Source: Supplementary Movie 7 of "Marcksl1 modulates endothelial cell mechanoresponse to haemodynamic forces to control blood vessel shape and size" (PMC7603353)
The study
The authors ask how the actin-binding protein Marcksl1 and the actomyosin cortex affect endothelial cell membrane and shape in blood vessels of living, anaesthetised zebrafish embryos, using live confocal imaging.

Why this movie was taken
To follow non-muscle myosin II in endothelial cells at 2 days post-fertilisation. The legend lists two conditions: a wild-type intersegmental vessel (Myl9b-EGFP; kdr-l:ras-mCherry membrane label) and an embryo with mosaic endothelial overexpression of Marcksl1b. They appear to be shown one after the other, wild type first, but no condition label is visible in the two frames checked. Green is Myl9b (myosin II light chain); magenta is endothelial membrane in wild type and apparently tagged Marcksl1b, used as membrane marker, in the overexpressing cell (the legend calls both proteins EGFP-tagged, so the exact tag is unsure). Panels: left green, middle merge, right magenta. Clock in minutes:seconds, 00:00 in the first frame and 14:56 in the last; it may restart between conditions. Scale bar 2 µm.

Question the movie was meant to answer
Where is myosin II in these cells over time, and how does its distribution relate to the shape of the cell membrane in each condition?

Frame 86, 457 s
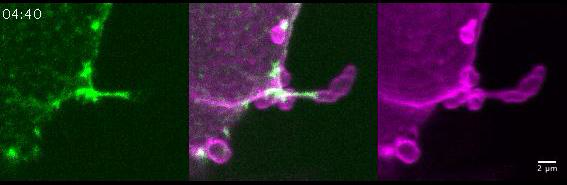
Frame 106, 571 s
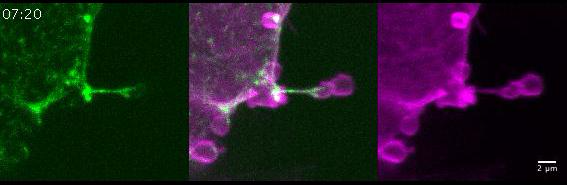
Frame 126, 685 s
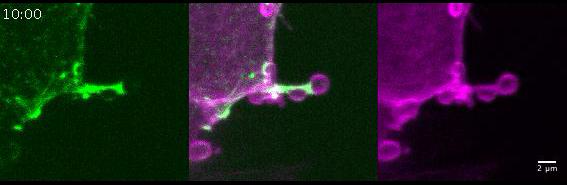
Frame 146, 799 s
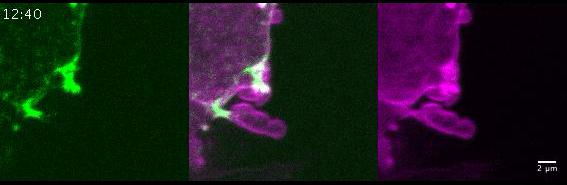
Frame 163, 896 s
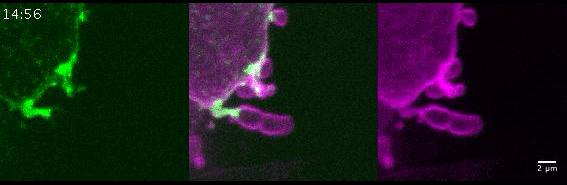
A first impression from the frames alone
The Myl9b-poor outer bulb disappears within about one frame, after minutes of slow shrinkage. Seen: the outer bulb is still a closed round lobe at 10:08 and 10:24, but by 10:32-10:40 both lobes are replaced by one pointed sac with a fine spike. The preceding shortening was only about 1 µm per minute. No Myl9b outline of the bulb precedes its loss. Inference: this looks like a snap-through. When a narrow neck opens, a small bulb under membrane tension can empty into a larger connected space, as in the two-balloon effect. The myosin rod may only have opened or shortened the neck. Rupture of the bulb, or movement out of the plane, are alternatives.

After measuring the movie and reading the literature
Two bleb lobes merge as myosin stalk shortens
In the one event filmed, the round tip of a blood-vessel bleb does not suddenly empty: it joins the smaller lobe beside it into one sac of about the same volume while its myosin-rich stalk quickly shortens, and the sac drains later.

This account rests on one event in one embryo, and the decisive tests (tracer, faster 3D imaging, myosin inhibition) cannot be run from these files.

In zebrafish vessels overexpressing Marcksl1b, blood pressure pushes out plasma-filled blebs bounded by two membranes (Fig. 5f,g). This protrusion ended in a round outer bulb, with a smaller lobe beneath a myosin-rich stalk. The reader saw the bulb vanish within a frame and proposed that it emptied by snap-through.

The abrupt change is real: two lobes at frame 129, one tapered sac at 130, in both channels, without splice or drift. But the boundary vanishes, not the contents. Bulb plus inner lobe measure 9.9 µm³ before, and the merged sac 10.7, 10.0 and 9.7 µm³ after. The bulb was the larger lobe, so the rule that a small balloon empties into a large one is not met. No fragments appear. Some measurements are less tidy: sac area falls 11% at the following step, and the bulb had already shrunk steadily for 88 s. Volumes assume rotational symmetry, and depth is unknown.

The stalk changes speed most. Its Myl9b end moved only 0.2 µm in 64 s, then about 3 µm in 40 s, beginning about one frame before the merge. These are its four largest inward steps in frames 95-133 and hold at four thresholds. The tip follows with a lag, and the gap between them varies from 1.6 to 2.4 µm. Beforehand, stalk Myl9b rose about 60% and a cup of it widened over the bulb's inner face. The outer wall stayed poor in Myl9b, as the reader said. Myl9b reached the distal sac later, as it drained. That a contracting stalk caused the merge is inferred; a merge that let the stalk recoil remains possible.

The other movies give limited support. None of three opened labels Myl9b. One bleb in Movie 6 merges two lobes within 12 s with a 6% area loss, but there the inner lobe passes into the outer, and a later episode grows. Movie 5 lobes remodel while holding dextran; Movie 4 is too slow.

The paper reports Myl9b gathering at the bleb base, expanding around the bleb, then retraction, illustrated by a small single bleb (Fig. 6c). Neither text nor supplements read describe lobe merging or sudden stalk shortening. The nearest model has large vacuoles beating small ones through competition for membrane, without a shared neck. This is a small new case of the reported retraction; snap-through is not supported.

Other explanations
Two-balloon snap-through emptying (about 10%). For: sudden shape change; Movie 6 shows one lobe emptying into its partner, so lobe-to-lobe flow does occur in these blebs. Against: volume conserved; the lobe said to empty is the larger; the tip withdraws over several frames and lags the rod. The small inner lobe being absorbed into the larger bulb cannot be excluded, but that is the opposite of the claim.
Merge first, rod recoil as a result (about 10%). For: neck already widening; sampling too slow. Against: the rod end moves at 129 while two lobes are still seen.
Lobes sliding over each other in projection or focus change (about 7%). For: depth unknown, inner lobe lies under the rod. Against: sharp membranes, touching lobes, simultaneous rod change.
Rupture or shedding (about 2%). For: spike. Against: no isolated fragments, background flat (7.2, 7.1, 6.9 at 129-131), closed sac.
Frame or display artefact (about 1%). Against: no splice or drift.
The spike is probably a retraction fibre or filopodium (inferred).

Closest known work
PMC7603353 (source; opened): nearest. Same Myl9b at the base, then around the bleb, then retraction. Left as new: the two lobes merging with volume conserved and the sudden stalk shortening, in one event.
PMC9944300 (opened, passages): model of inverse blebs in which large vacuoles win over small by competing for membrane; no shared neck, and here the larger lobe was said to empty.
PMC4632591 (opened, passages): model in which bleb retraction needs cortex retraction plus membrane shrinkage, over 1-2 min; single axisymmetric bleb, no merging.
PMC6391022 (abstract only): bleb inflation by cytoplasm flow in zebrafish germ cells. PMC8253594 (abstract only): cofilin-1 at leader-bleb necks. Neither abstract mentions merging lobes.

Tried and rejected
1) Fixed-region volume gave a false sharp loss at 130-132 because the protrusion slid out of the region; replaced by base cuts that follow it. Cuts and the lobe boundary were set by hand.
2) My first draft compared a bulb volume that included stalk pixels with a sac that did not; recomputed like for like, still conserved.
3) First draft said the tip followed at a nearly fixed distance; the gap varies 1.56-2.44 µm, so this is withdrawn.
4) First Movie 6 area included vessel base (769 to 745 px) and was insensitive; base removed, the fall is 6%.
5) Debris or leaked membrane: none found.
6) Transfer to the lower protrusion: its area grows 14.2 to 17.3 µm² at 132 and 26.9 by 139, but the sac holds volume at 131-134; timing may be chance, not excluded later when the sac drains.
7) Tracer, 3D and inhibitor tests cannot be run from these files.

